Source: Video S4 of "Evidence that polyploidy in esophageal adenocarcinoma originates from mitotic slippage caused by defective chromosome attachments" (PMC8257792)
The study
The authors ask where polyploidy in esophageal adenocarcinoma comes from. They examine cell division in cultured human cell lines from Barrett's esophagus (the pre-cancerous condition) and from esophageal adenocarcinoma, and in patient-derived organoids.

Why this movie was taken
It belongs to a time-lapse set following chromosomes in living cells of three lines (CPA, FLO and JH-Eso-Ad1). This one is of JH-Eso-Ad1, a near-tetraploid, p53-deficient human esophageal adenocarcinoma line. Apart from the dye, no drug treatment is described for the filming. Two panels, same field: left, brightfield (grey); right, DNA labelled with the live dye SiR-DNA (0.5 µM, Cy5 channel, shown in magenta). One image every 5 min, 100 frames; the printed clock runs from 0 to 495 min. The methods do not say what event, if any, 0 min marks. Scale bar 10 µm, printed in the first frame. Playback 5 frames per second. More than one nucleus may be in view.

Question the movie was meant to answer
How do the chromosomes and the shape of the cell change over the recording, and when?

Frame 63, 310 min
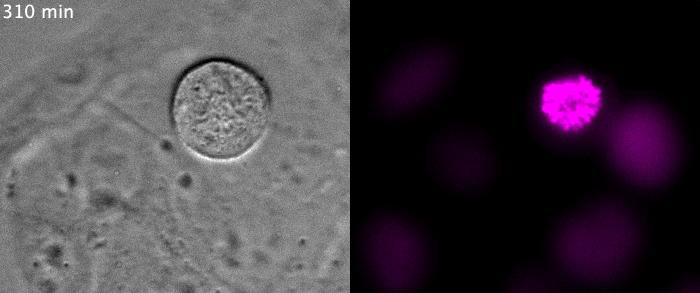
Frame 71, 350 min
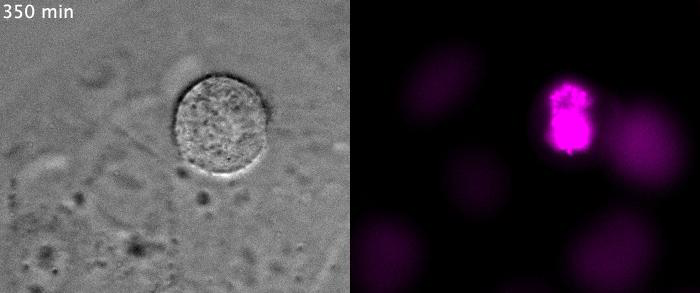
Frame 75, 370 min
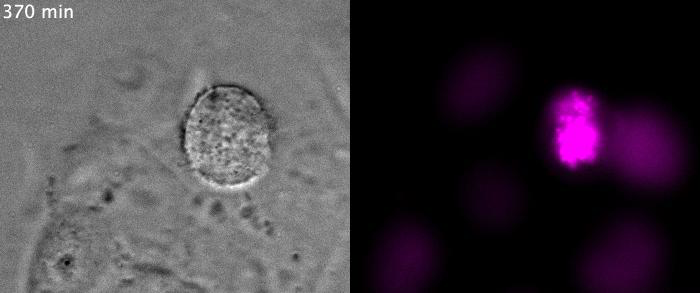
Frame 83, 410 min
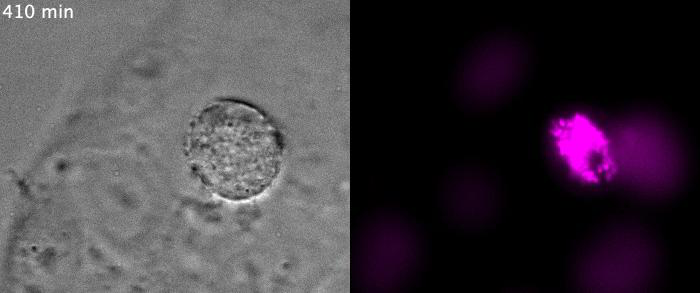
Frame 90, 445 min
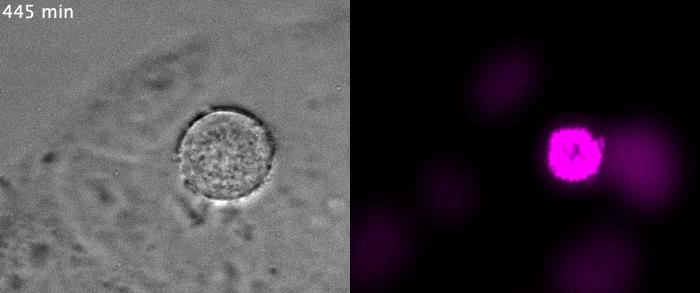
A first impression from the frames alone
An anaphase-like stretch that reverses: two joined chromatin clusters part, stall, and merge. Seen: a waist forms at 350 min. The mass stretches to nearly 12 µm by 365 min, longer than any earlier plate, while the cell becomes oval along the same axis. It stays a gapped column to about 400 min, then merges by 410 min as the cell rounds. No furrow forms. Known: cohesin cleavage is irreversible, so a normal anaphase should not reverse. Inference: candidates are anaphase with chromatids still linked, cohesion fatigue followed by recapture, or spindle elongation without separase activation. An elongation cycle lasting about an hour without mitotic exit would be unusual.

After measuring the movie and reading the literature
Chromosomes stretch apart, then regather after six hours
In one cancer cell stalled in division for about six hours, the chromosome mass stretched into an uneven column for roughly an hour and then regathered without dividing, an event the authors already describe as chromosomes drifting from the plate and trying to realign.

Nothing here shows whether sister chromatids separated: kinetochores, spindle, cyclin B and depth were not imaged. This is one event in the one JH-Eso-Ad1 cell available, and 0 of 3 cells in the other movies shows it.

What is seen is a reversible lengthening. After nearly six hours of arrest the chromatin, 8-9.9 µm long until then, reaches 11.9 µm at 365 min and 12.3 at 395, and is back to 9.0 by 435. The cell becomes oval, mostly by narrowing (short axis 13.9 to 12.5 µm, aspect to 1.24), then rounds. No furrow ingresses. Frames are continuous, and saturation is lower during the stretch than around it.

It is less like anaphase than the first reader thought. The mass never parts: the waist keeps at least 75% of the smaller lobe and vanishes at 370-375 min, while the two full anaphases in S1 and S2 fall to 0-2%. Evidence for two distinct clusters is itself weak, since undivided plates give similar waists, 0.81 in this cell at 70 min and 0.48-0.96 in FLO S3. The lobes look uneven, near 30:70, in a saturated channel; one is partly out of focus. Cell and chromatin axes match only roughly. Later the column is ragged, and the compact ring returns only around 435-450 min.

The best guess, about even odds, is plate breakdown by cohesion fatigue with partial regathering. Timing fits scattering in arrested human cells, but published scattering persists for hours, which counts against it. Decongression with paired sisters explains the return better and is the nearest rival. A rigid tilted disc is too short to explain the length, but bending is not excluded. Abortive anaphase with linked chromatids, perhaps through dye and light damage (abstract only), lacks equal lobes, a furrow and exit; no dye-free control exists.

The source paper already reports it: six hours after envelope breakdown the chromosomes drifted, attempted to realign and failed, possibly by cohesion fatigue, and Fig. 2D prints the column at 360 min. The legend calls it an attempt to enter anaphase. Only the measurements are added. The stated decondensation is not visible by 495 min, so slippage is not shown within this film. Score low: real, reported, of a known kind.

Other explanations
(a) Decongression with sisters still paired (unstable attachments), about 20%. For: it explains the return best; PMC1762334 describes human cells that leave, regain and again leave alignment; the source paper reports attachment defects. Against: late onset fits fatigue somewhat better; not separable here. (b) Plate rotation, tilt or bending, about 15%. For: en-face rings before and after, one lobe out of focus, single plane, and a shallow waist also occurs in intact plates. Against: a rigid flat disc cannot project longer than its diameter, and 11.5-12.3 µm exceeds this cell's 9-9.9 µm; a deformed plate is not excluded. (c) Abortive anaphase with linked chromatids, including SiR-DNA and light damage, about 12%. For: oval cell, lobed column, the movie legend, 100 exposures at 0.5 µM dye, and PMC10509460's abstract on dose- and light-dependent segregation failure. Against: uneven lobes, waist never below 0.75, no furrow, no exit in the remaining film. No dye-free or low-light control exists. (d) Display or acquisition artefact, under 3%.

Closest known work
Nearest: PMC8257792 (opened), the source itself: same cell, same event, same leading explanation; what is left as new is only measurement (length, duration, uneven lobes, cell narrowing). PMC3149067 (opened): prolonged metaphase arrest leads to uncoordinated cohesion loss and scattering; same timing class; differs in induced arrest and persistent scatter; about 10% of its cyclin B Δ86 cells are instead anaphase-like with equal separated masses. PMC3492190 (opened): proTAME, a few chromosomes leave first, then many go to the poles, arrest persists. PMC1762334 (opened): reversible decongression after PIASγ loss. PMC10509460: opening returned no matching passage; only the abstract opening was read. PMC3969274: abstract only.

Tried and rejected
First global measurement script failed on missing values; replaced by a half-maximum mask. Duplicates, jumps, whole-field focus loss: not found. Saturation as cause: rejected. Rigid tilt as sole cause: rejected by length; bending not rejected. Waist as proof of two clusters: rejected, because intact plates also give shallow waists. Full anaphase: positive controls S1 and S2 reach 0.00-0.02, this cell 0.75. S3 Feret values include nearby haze and are rough; controls used slightly different thresholds (0.5-0.6 of peak).

